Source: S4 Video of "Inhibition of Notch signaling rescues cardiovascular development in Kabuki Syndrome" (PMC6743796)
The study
The authors made zebrafish lacking Kmt2d, a histone methyltransferase gene mutated in many people with Kabuki Syndrome, and examined how the heart and blood vessels form in them.

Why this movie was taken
It follows the region where the aortic arches develop, in a living kmt2d zy59 homozygous mutant; a wild-type sibling is shown separately in S3 Video. Embryos from a heterozygous cross were anaesthetised, mounted in 0.6% agarose and filmed overnight from 2 to 3 days post fertilization; genotype was assigned afterwards. Green is GFP from tg(kdrl:GFP), marking endothelial cells (vessel lining) and endocardial cells (heart lining). Single panel, lateral view, head to the left. Confocal time-lapse, one image every 20 min according to the methods; 35 frames would span about 11 h, but no clock is printed. The matching figure stills are maximum projections; whether the movie is too is not stated. Scale bar 50 µm.

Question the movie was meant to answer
How do vessels in the aortic arch region develop in a kmt2d mutant during this period, and how do their endothelial cells behave?

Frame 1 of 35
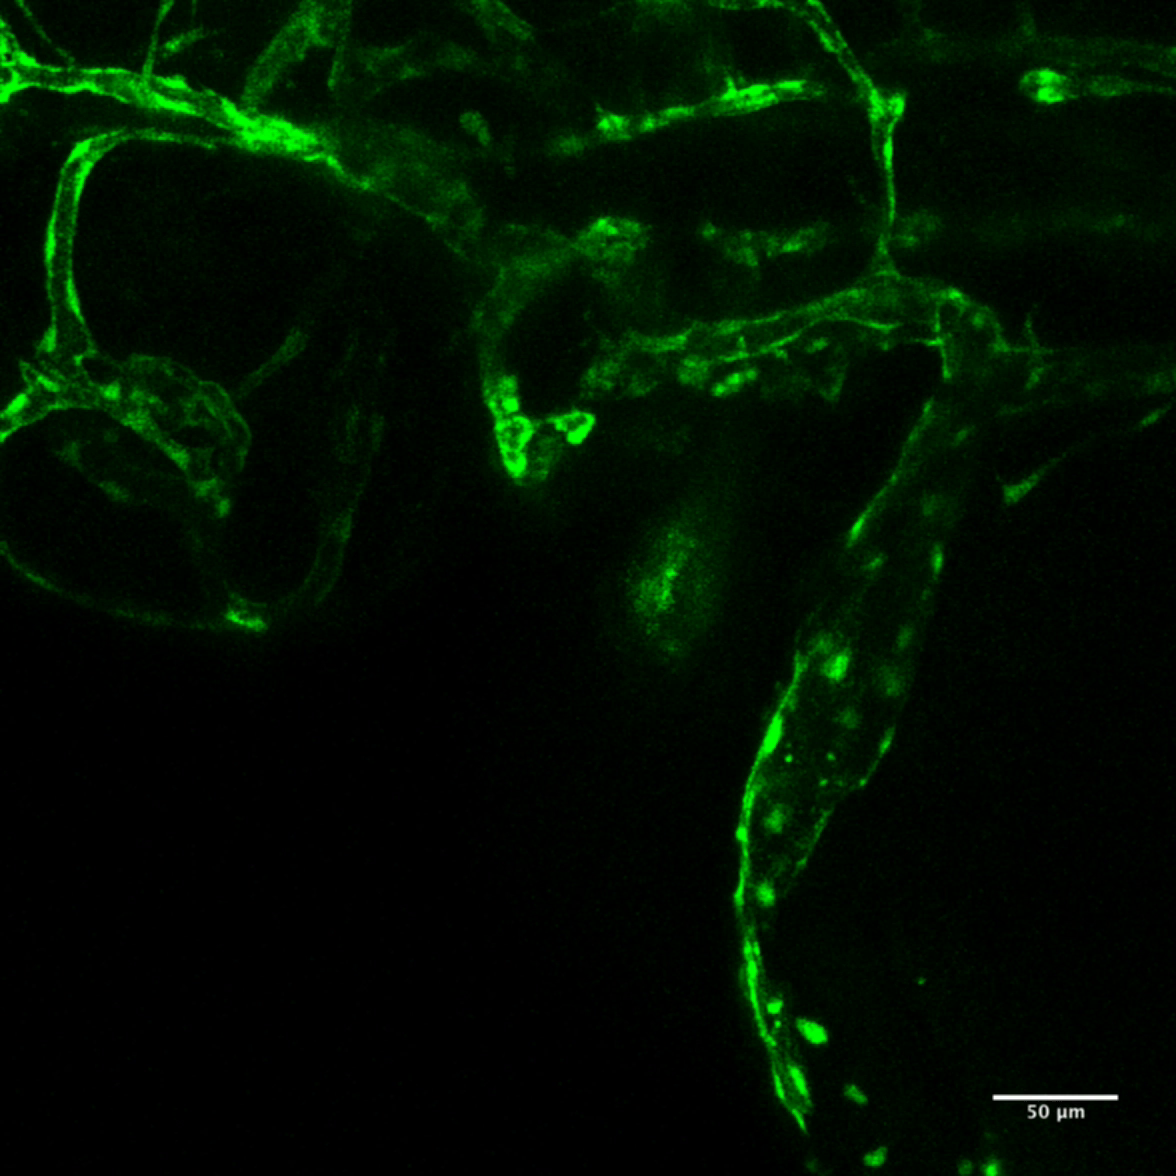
The tissue is the embryo's pharyngeal vasculature. Aortic arch arteries normally carry blood from the heart's outflow tract, around the pharynx, to the lateral dorsal aortae. In other zebrafish work, progenitors of the posterior arches (3 to 6) gather in clusters beside the pharynx; those of arch 5 sprout dorsally by about 48 h and form a tube by about 60 h [PMC10114070]. Kmt2d methylates histone H3K4, mainly at enhancers, so its loss could alter the gene programmes guiding these steps. The movie asks how kdrl-expressing cells behave without it, though only the wild-type sibling can show what is abnormal.

At the outset, the mutant has already built much of its head circulation: vessels encircle the eye, and paired walls mark open tubes. A broad channel descending over the yolk is probably the common cardinal vein, fed by a longitudinal head vein; the rounded cells within and beyond it may be blood or detached endothelial cells. The arch region looks less complete. A curved vessel behind the eye, probably the first arch, ends in a cluster of bright, rounded endothelial cells; the rearmost, joined by a thin link, sits where the sibling already has a wide tube, probably the opercular artery. Beneath the head vein, where the sibling carries four rounded arch buds, the mutant has patchy cells and one faint finger-like loop. The diffuse signal below is possibly endocardium blurred by heartbeat. One frame cannot distinguish delayed assembly from vessels outside the focal range.

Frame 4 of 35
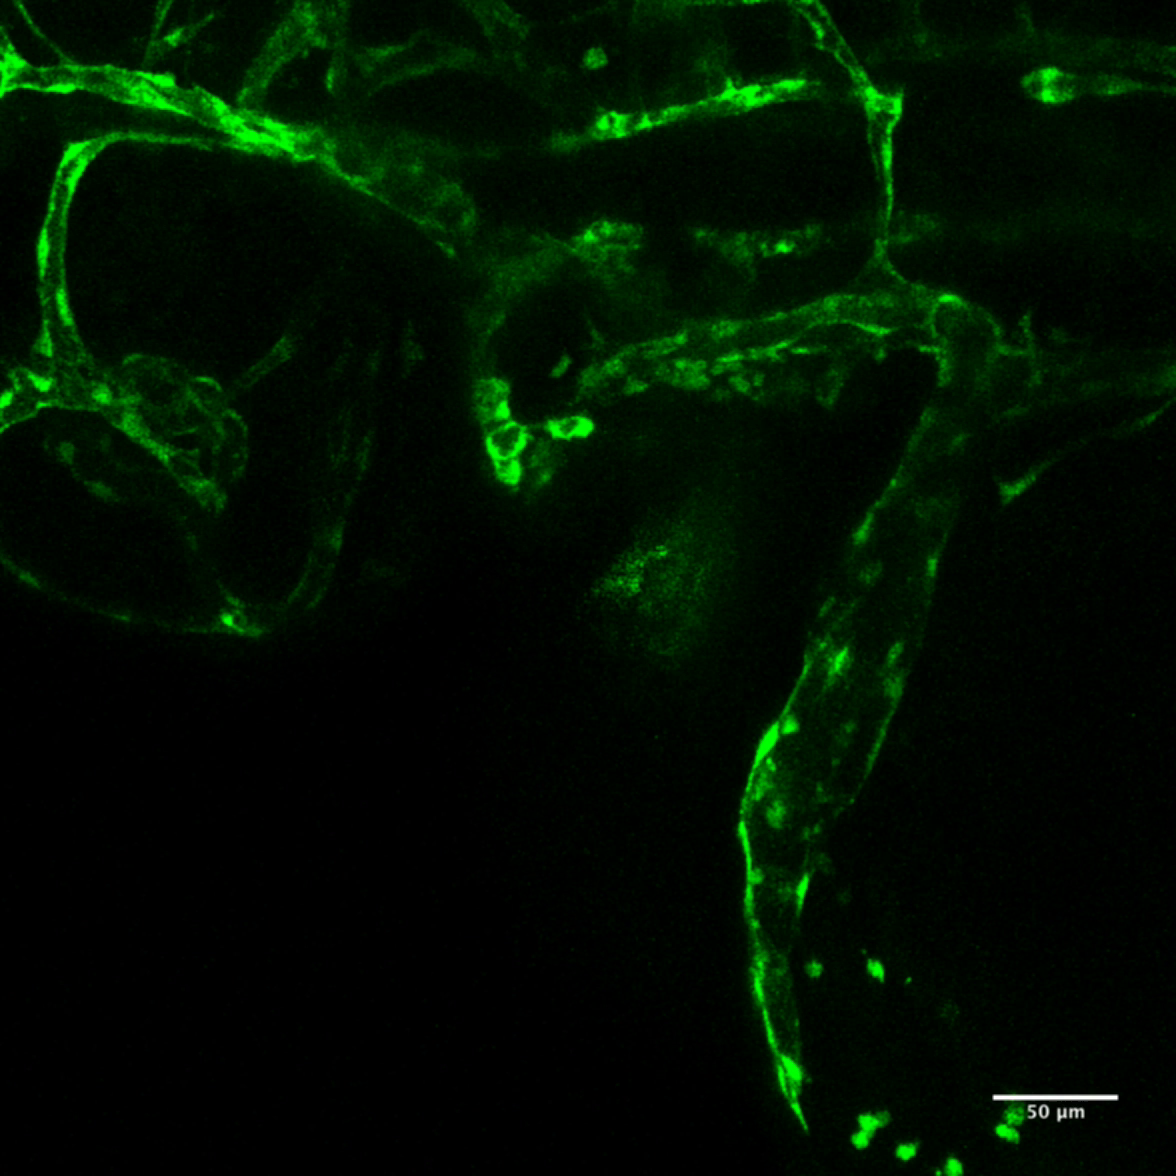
Over roughly an hour, the clearest remodelling is in the probable common cardinal vein rather than the arches. Its endothelium now outlines more of the ventral end: the rear wall, which faded out partway down, now has a bright cell and faintly continues toward the tip, opposite the front wall. In other zebrafish work, this vein grows by endothelial cells crawling around blood already flowing over the yolk, and the mutant cells are probably doing the same, although a shift in focus could add to the effect. Two rounded cells beyond the vein hold nearly the same place across successive images, so these are probably attached or crawling rather than carried in fast flow.

The arch cluster has made no new tube. Its cells keep their places, with clearer bright rims around dark centres, which could be small lumens or simply dim cell interiors. The diffuse patch below changes shape irregularly between images, supporting a beating heart.

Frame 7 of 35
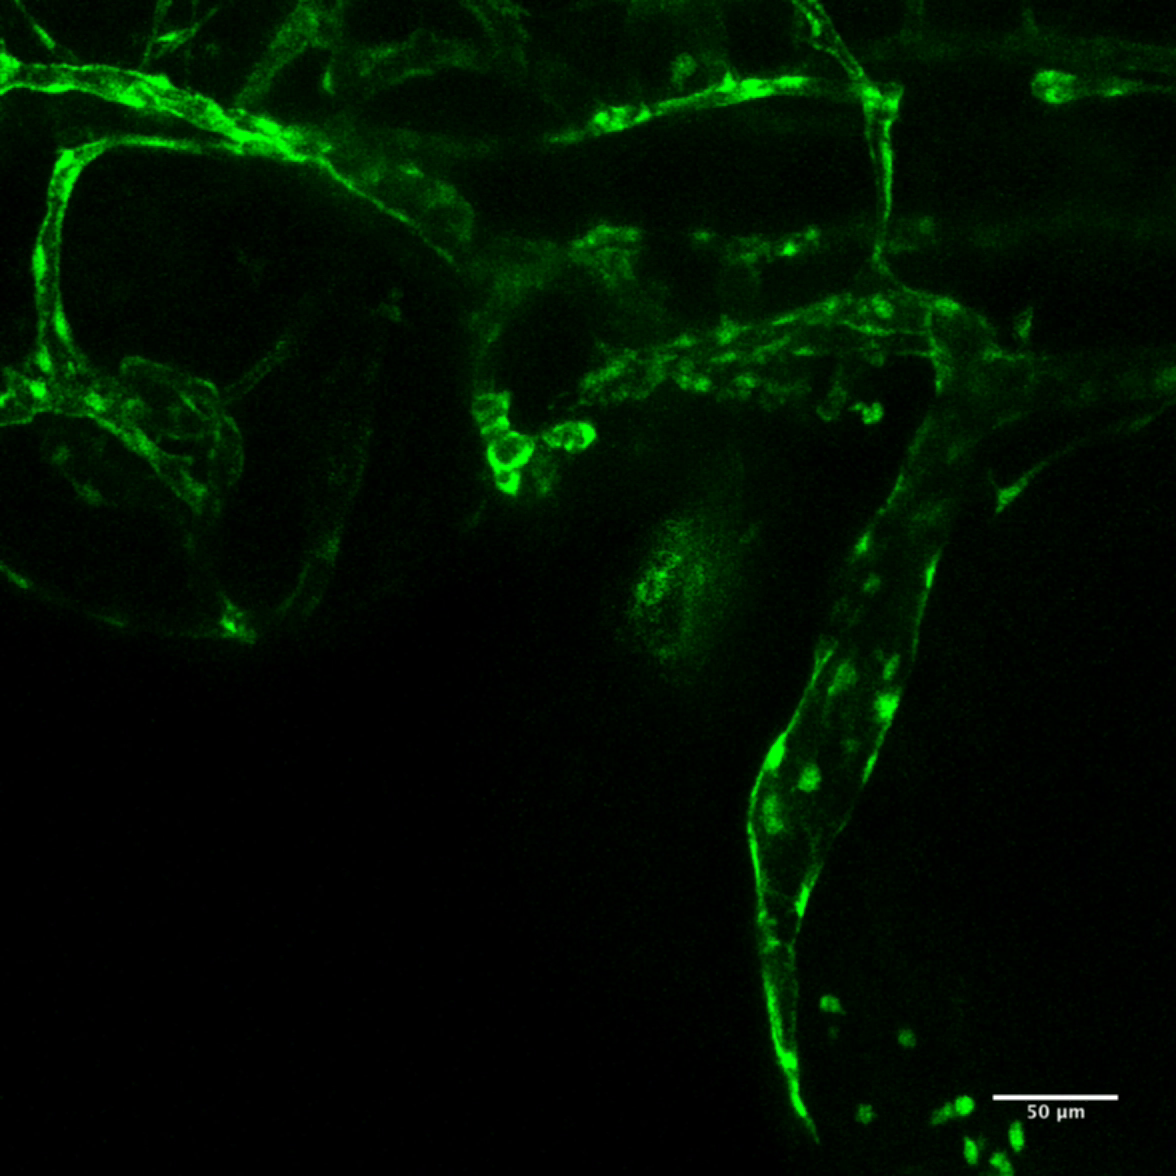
The mutant's probable common cardinal vein keeps refining its ventral end. Its rear endothelial wall now runs almost unbroken to the tip, and fine strands cross between the walls, probably junctional edges or thin processes of overlapping endothelial cells. Because the walls persist from image to image, focus alone is less likely to explain the earlier gain.

The rounded cells outside the vein change position and grouping between images. Where one can be tentatively followed, it shifts by about 10 µm per interval, too slow for flowing blood, so these cells are probably crawling or drifting, perhaps as macrophage-like cells, though kdrl:GFP cannot identify them.

The first arch is losing visibility above its cluster. The curved limb behind the eye has dimmed by about 30% since the start, while the field as a whole and the cluster below keep their brightness. Bleaching alone does not explain this; the limb may be regressing, narrowing or moving out of focus. The cluster still opens no connected tube. Its ring-shaped cells persist, and since soluble GFP normally enters nuclei, their dark centres may be small lumens or vacuoles. About two hours without elongation fits slow assembly, but not yet a mutant-specific defect.

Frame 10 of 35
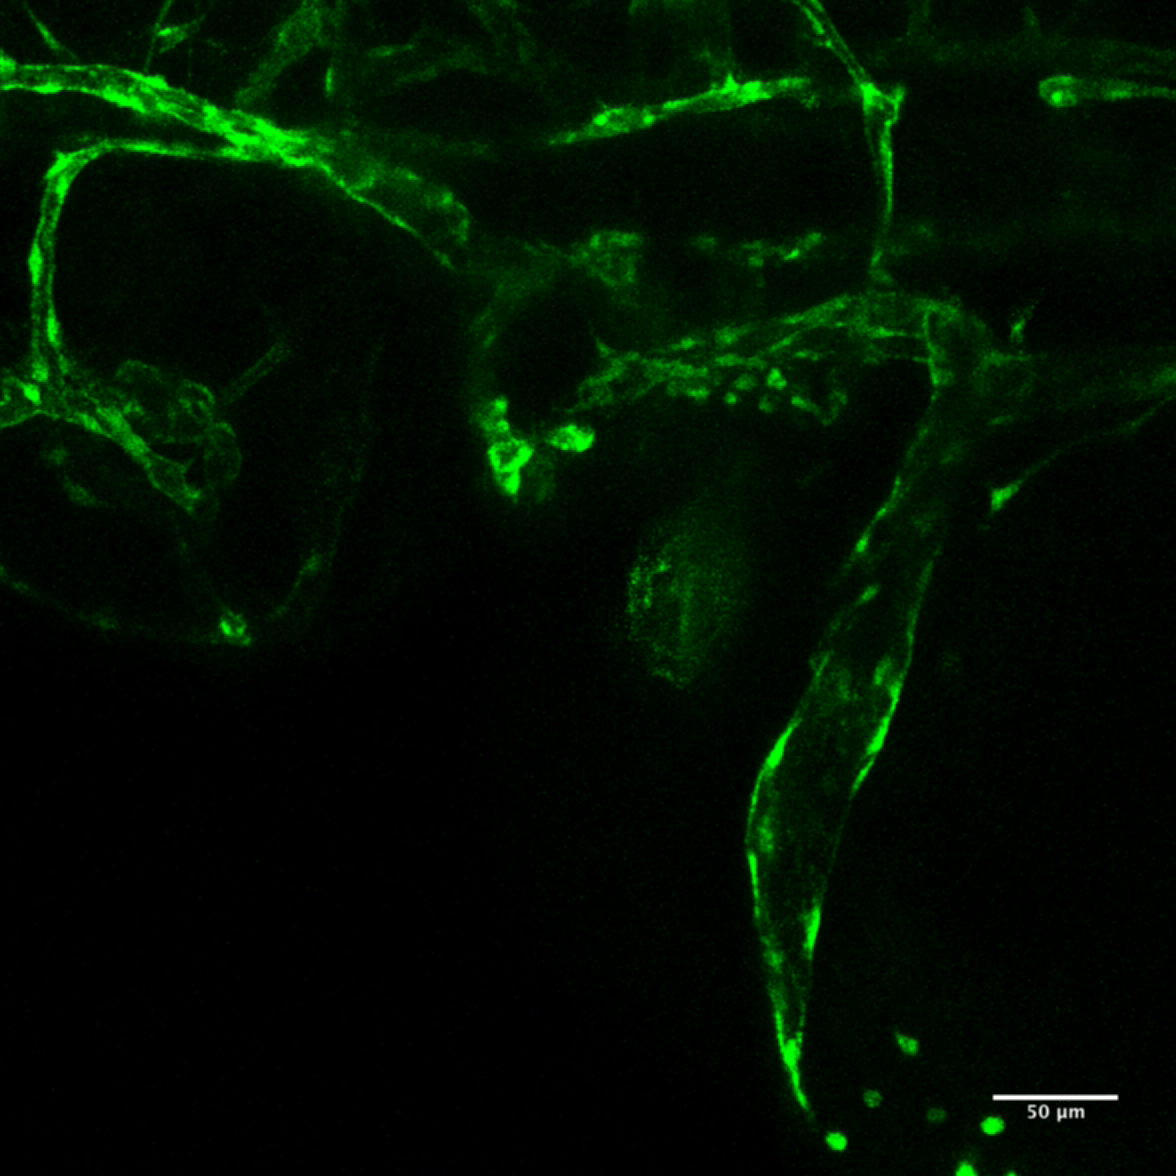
The mutant's probable common cardinal vein is smoothing its lining rather than lengthening. On the rear wall, a rounded endothelial cell flattens into a spindle along the vessel, and a neighbour nearer the tip shifts about 10 µm ventrally over the hour, consistent with endothelial cells crawling and spreading along the wall. The fine strands between the walls fade, so they were probably transient processes or cell edges passing through focus. One rounded cell inside the outline is gone by the next image, while another persists dimly; the first may have been blood or an endothelial cell leaving focus.

Small rounded cells beneath the head vein rearrange and stand out more clearly. They could be blood progenitors moving toward the thymus, which occurs near this age in other zebrafish work, but kdrl:GFP cannot establish that.

The arch cluster remains unconnected. Its main ring persists, but the neighbouring cell's dark centres fill in, weakening the idea that these were all stable lumens.

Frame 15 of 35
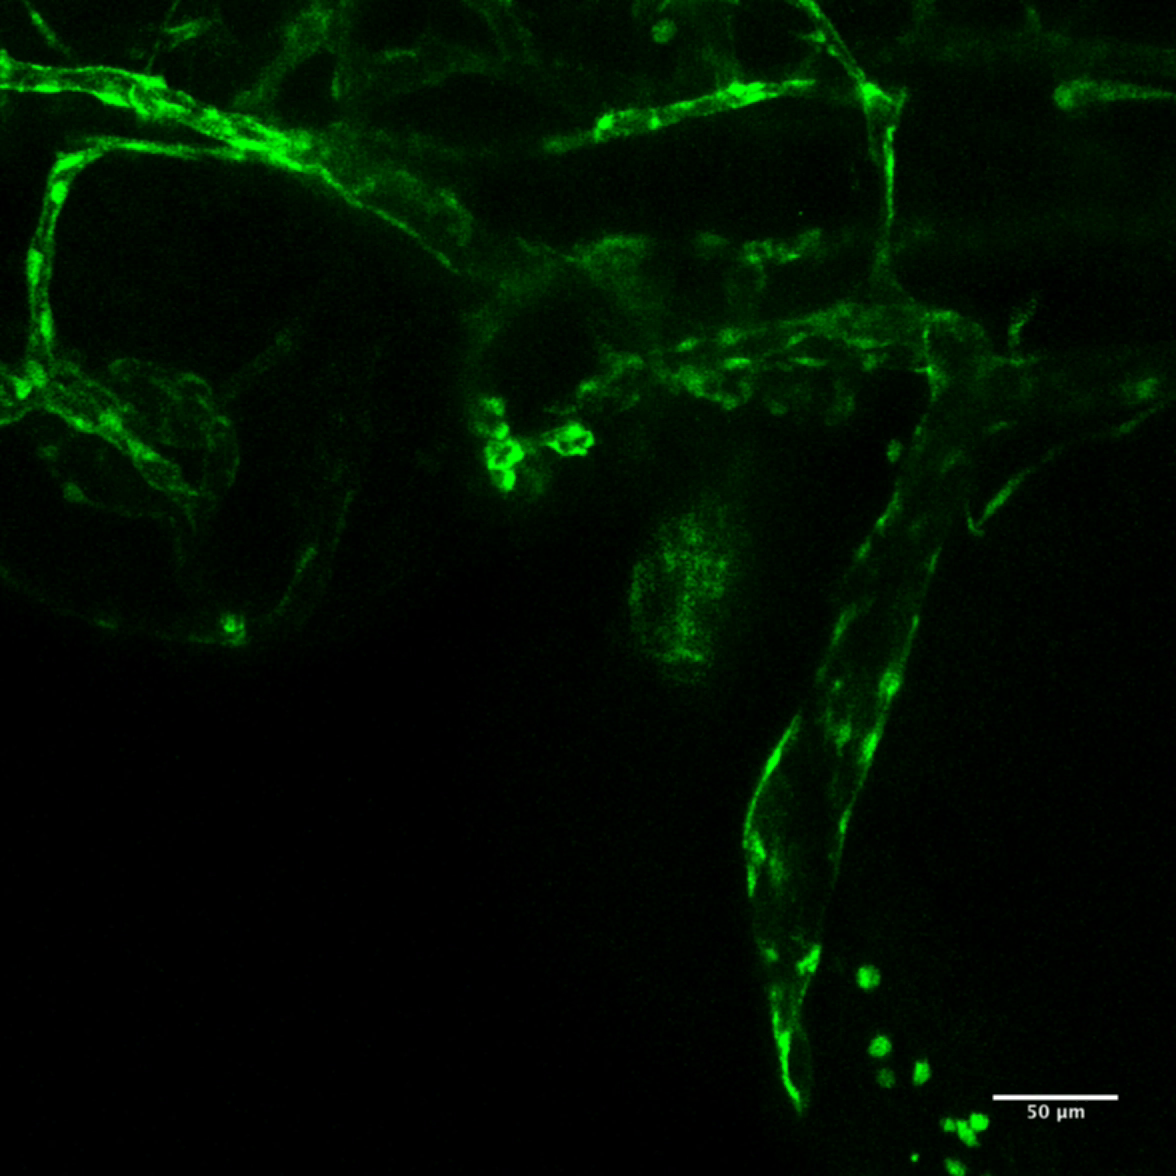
Over about 100 minutes, the mutant's endothelial cells keep migrating, most plainly where the probable common cardinal vein meets its posterior branch. A tapered endothelial cell there lengthens toward the vein by roughly 12 µm and ends in a fork, as a sprout tip or crawling cell would. In the vein's rear wall, a cell slides ventrally by a similar distance, thins, then gathers into an irregular body; higher up, a spindle cell separates from its neighbours. The tip does not advance, so the wall is rearranging rather than lengthening. Outside it, a rounded cell now sits farther dorsally and lingers beside the vein, again too slow for flowing blood.

In the arch region, a thin endothelial strand from the front end of the patchy tissue beneath the head vein now reaches about 10 µm farther toward the cluster than in the early images and lies just above its rearmost cell. It may be a process seeking a connection or a vessel edge coming into focus, and it does not touch the cluster. The cluster makes no connected tube. Its smaller, rearmost cell, which had filled in, becomes a ring again and stays so for several images, so its dark centre is changeable, perhaps a vacuole, an unstable lumen or a focus effect. Because endothelial cells nearby are motile, the cluster's lack of elongation is not a general failure of movement.

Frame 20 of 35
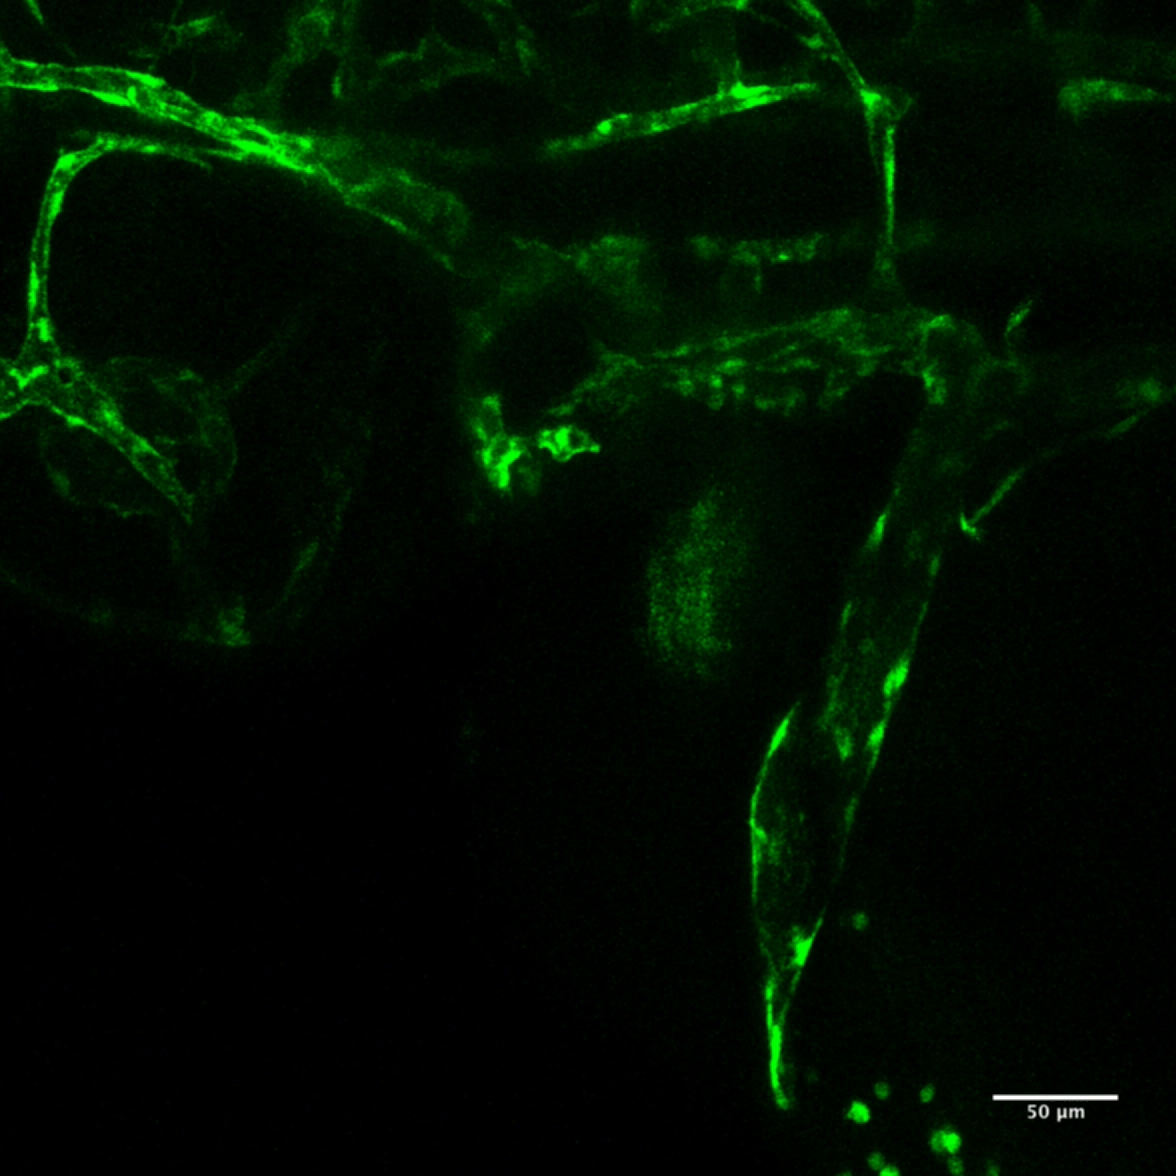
The probable common cardinal vein is now narrowing at its ventral end. Its two walls, which enclosed a small loop at the tip, have drawn together into one bright strand, while a rear-wall endothelial cell just above becomes wedge-shaped where they meet. The change builds over several images, so the end is probably collapsing or having its lining pulled together, although a lumen just out of focus remains possible. Higher up, the front wall has lost its even line: its upper stretch moves inward by roughly 7 µm, leaving a step above a pointed front-wall cell, as if the lining were drawn in there or two wall segments had slid past each other. The wild-type sibling's vein also narrows during its film, so narrowing need not be a mutant effect, but its two walls stay apart. One rounded cell touches the rear wall just above the strand for two images and then disappears; its fate is unclear.

The arch cells also change shape. The posterior ring becomes angular and extends a short process rearward, and its neighbours look more branched, suggesting active cell edges. The cluster neither elongates nor joins another vessel, so after roughly six hours its endothelial cells can remodel but still build no visible continuous tube.

